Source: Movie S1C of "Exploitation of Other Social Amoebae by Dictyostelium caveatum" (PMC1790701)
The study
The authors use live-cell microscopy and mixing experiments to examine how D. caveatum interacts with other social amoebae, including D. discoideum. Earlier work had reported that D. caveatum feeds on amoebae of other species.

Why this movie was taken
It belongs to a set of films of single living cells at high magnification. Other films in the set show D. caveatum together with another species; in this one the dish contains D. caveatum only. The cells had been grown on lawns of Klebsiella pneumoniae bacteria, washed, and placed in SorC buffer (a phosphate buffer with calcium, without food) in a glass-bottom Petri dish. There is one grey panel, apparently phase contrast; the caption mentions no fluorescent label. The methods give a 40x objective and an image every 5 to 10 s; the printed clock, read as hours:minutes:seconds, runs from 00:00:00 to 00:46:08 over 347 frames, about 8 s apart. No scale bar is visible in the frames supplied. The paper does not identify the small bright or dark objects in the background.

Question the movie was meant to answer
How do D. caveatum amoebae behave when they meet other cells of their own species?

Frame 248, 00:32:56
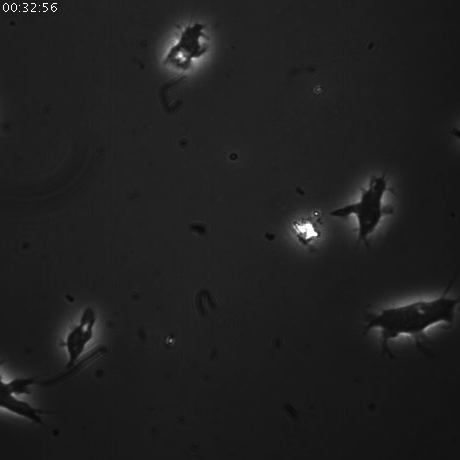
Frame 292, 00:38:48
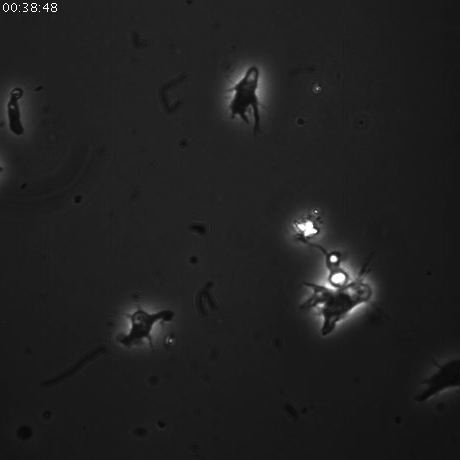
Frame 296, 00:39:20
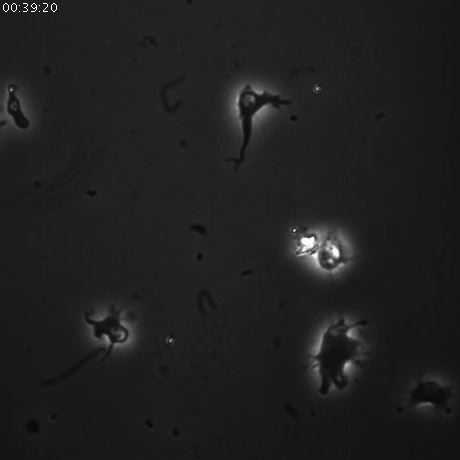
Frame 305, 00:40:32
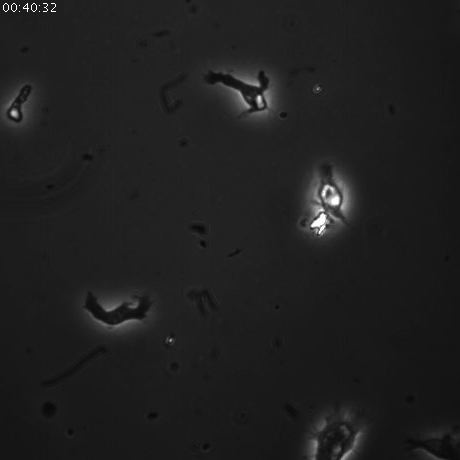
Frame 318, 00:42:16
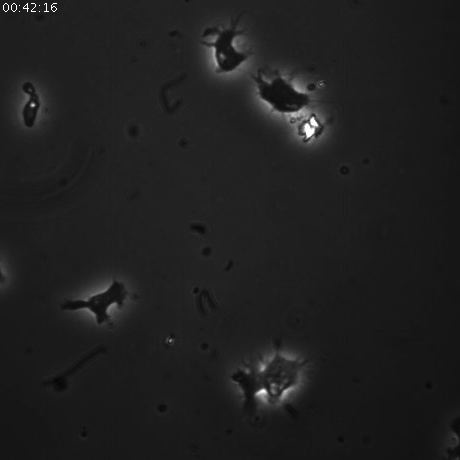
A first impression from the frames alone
A cell pressed against a larger conspecific becomes two bright beads, then escapes and crawls normally. Seen: the carrier already holds a very bright round body at 00:38:08, just before close contact. By 00:38:48 it is two bright beads, one against the large cell and one joined by a thin process to the refractile material. By 00:39:20 it is a single rounded cell beside the material, and by 00:40:32 it is crawling with the material in tow. Inference: this is the film's closest approach to a predatory event. It could be an aborted partial engulfment (nibbling or trogocytosis), a contact-triggered cortical contraction, or tension-driven pearling of a stretched cell anchored at both ends. The bright body before contact argues that rounding may have started independently. The large cell's arms hide whether a cup forms.

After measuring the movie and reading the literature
Touched amoeba briefly rounds up, then crawls away
One amoeba pulled itself into two bright round beads while touching a larger cell of its own species and then crawled off, but bright rounding also occurs in cells that have touched nothing for about a minute, so it is not evidence of an attack.

Two tests that matter could not be done. The rate of beading with and without contact was not measured, because automatic outlines fail on bright cells. Membrane transfer cannot be seen in an unlabelled, single-plane film.

The event itself is real. A small amoeba meets a larger cell of its own species, rounds against it as a bright ball, for about two frames shows a second bead tethered to a lump of debris, then separates and crawls. Contact lasts about 48 seconds. Frames are not repeated.

Beads are not special to contact. Of 15 bead events followed frame by frame for 64 seconds beforehand, 6 had no visible cell contact, 3 had clear contact, 5 were unclear and 1 is this event. They come from a few cells and are not independent. Probable prey cells in Movie S1D also show beads while apart. The paired, tethered form was seen once in 15.

Contact is not sufficient. In about four earlier contacts or close approaches by what looks like the same pair, the small cell made no large bead, though small bright spots or rings appeared in some.

Some measurements go against this reading. The small cell had bright patches at frames 279-281 but was dark again at 283-284. The bright body appears at frame 285 in the arm facing the large cell, when the two arms are only some 8-10 pixels apart, and at frame 286 both arms have drawn back and the large cell's arm is bright too. Another small cell touched at frames 226-227 became a ball by frames 228-230. With the focal event, that is 2 of about 6 contacts with the large cell. A contact-triggered withdrawal, as part of self-avoidance, therefore remains open at about one in three.

Predation is the least supported. Arms flank the ball, and a bright spot shows in the large cell at frames 293-294, but it is gone 8 seconds later and similar spots occur at frames 238-240 and 258. Rough areas overlap before and after, with no gain by the large cell; a small bite would be missed. Prey in S1A, S1B and Fig. 1A are enclosed and remain as bodies in the predator.

The best account is ordinary transient rounding coinciding with a collision, with adhesion to the debris drawing out the neck. Both mechanisms are inferred.

The nearest paper is the source itself, which reports that D. caveatum cells part without surrounding each other, citing this film. Only the beads are unreported in the passages read. Rounding after partial loss of adhesion is known in cultured animal cells, whereas the Dictyostelium study I opened found no rounding linked to its signal. The finding scores low.

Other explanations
1. Contact-triggered withdrawal or contraction, part of self-avoidance (about 33%). For: onset at f285-286 in the facing arms of both cells; the f226-230 event. With the focal event, 2 of about 6 contacts involving the large cell gave a large bead. Against: about 4 of 6 did not; 6 of 15 beads had no contact. Test needed: bead rate with and without contact; not done.
2. Aborted engulfment, nibbling or trogocytosis (about 5%). For: the large cell's arms flank the bead at f290-292; transient bright spot in it at f293-294. Against: the spot lasts 2 frames and similar ones occur at other times; no cup visible; the large cell's area does not rise; engulfed prey in S1A/S1B and Fig. 1A stay as bodies in the predator. Test needed: labelled membranes and z-stacks; cannot be run here, and small transfers are not excluded.
3. Tension-driven pearling (about 7%). For: two beads, a neck and a tether at f291-292. Against: the main bead formed at f286-289, before the process is seen reaching the clump at f290-291. Tension may still have shaped the second bead.
4. File or optical artefact (<1%): no repeated frames, outlines move with the cell.

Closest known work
PMC1790701 (opened, passages): nearest. Same film and outcome, cells part without ingestion; what is left is only the description of transient bright beads and their timing.
PMC10165398 (opened, passages): partial loss of adhesion triggers actomyosin-dependent rounding with retraction fibres in cultured animal cells; similar kind of shape change, different organism, induced by enzyme.
PMC3547869 (opened, passages): starving D. discoideum change cell-substrate distance periodically; the authors "did not find rounding up" correlated with their impedance response, which gives no support to spontaneous rounding.
PMC6364505 (abstract only): D. discoideum carry micro-cargo, like the towed clump.
PMC4398973, PMC7213982 (abstracts only): contact inhibition of locomotion in fly haemocytes; contact following in Dictyostelium.
Searches found no paper on transient bright beads in D. caveatum. Waddell's papers were not opened.

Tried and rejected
My first draft listed f163 as contact-free; frame-by-frame viewing shows its rear process next to the clump and a neighbour at f153-155, so it is now unclear. My first draft also used the f285 bright body as evidence against a contact trigger; a check shows facing arms close together then, so that is withdrawn. The first segmentation was discarded; the second is used only for dark, spread cells. The 80 blob hits mix beads, halo gaps (f58) and debris on another cell (f143-172), so no rate is quoted. The whole-film sheets (every fourth frame) are too coarse to count all contacts. The slender dumbbell body at the left edge is a separate object. Carrier identity after about f324 is uncertain.

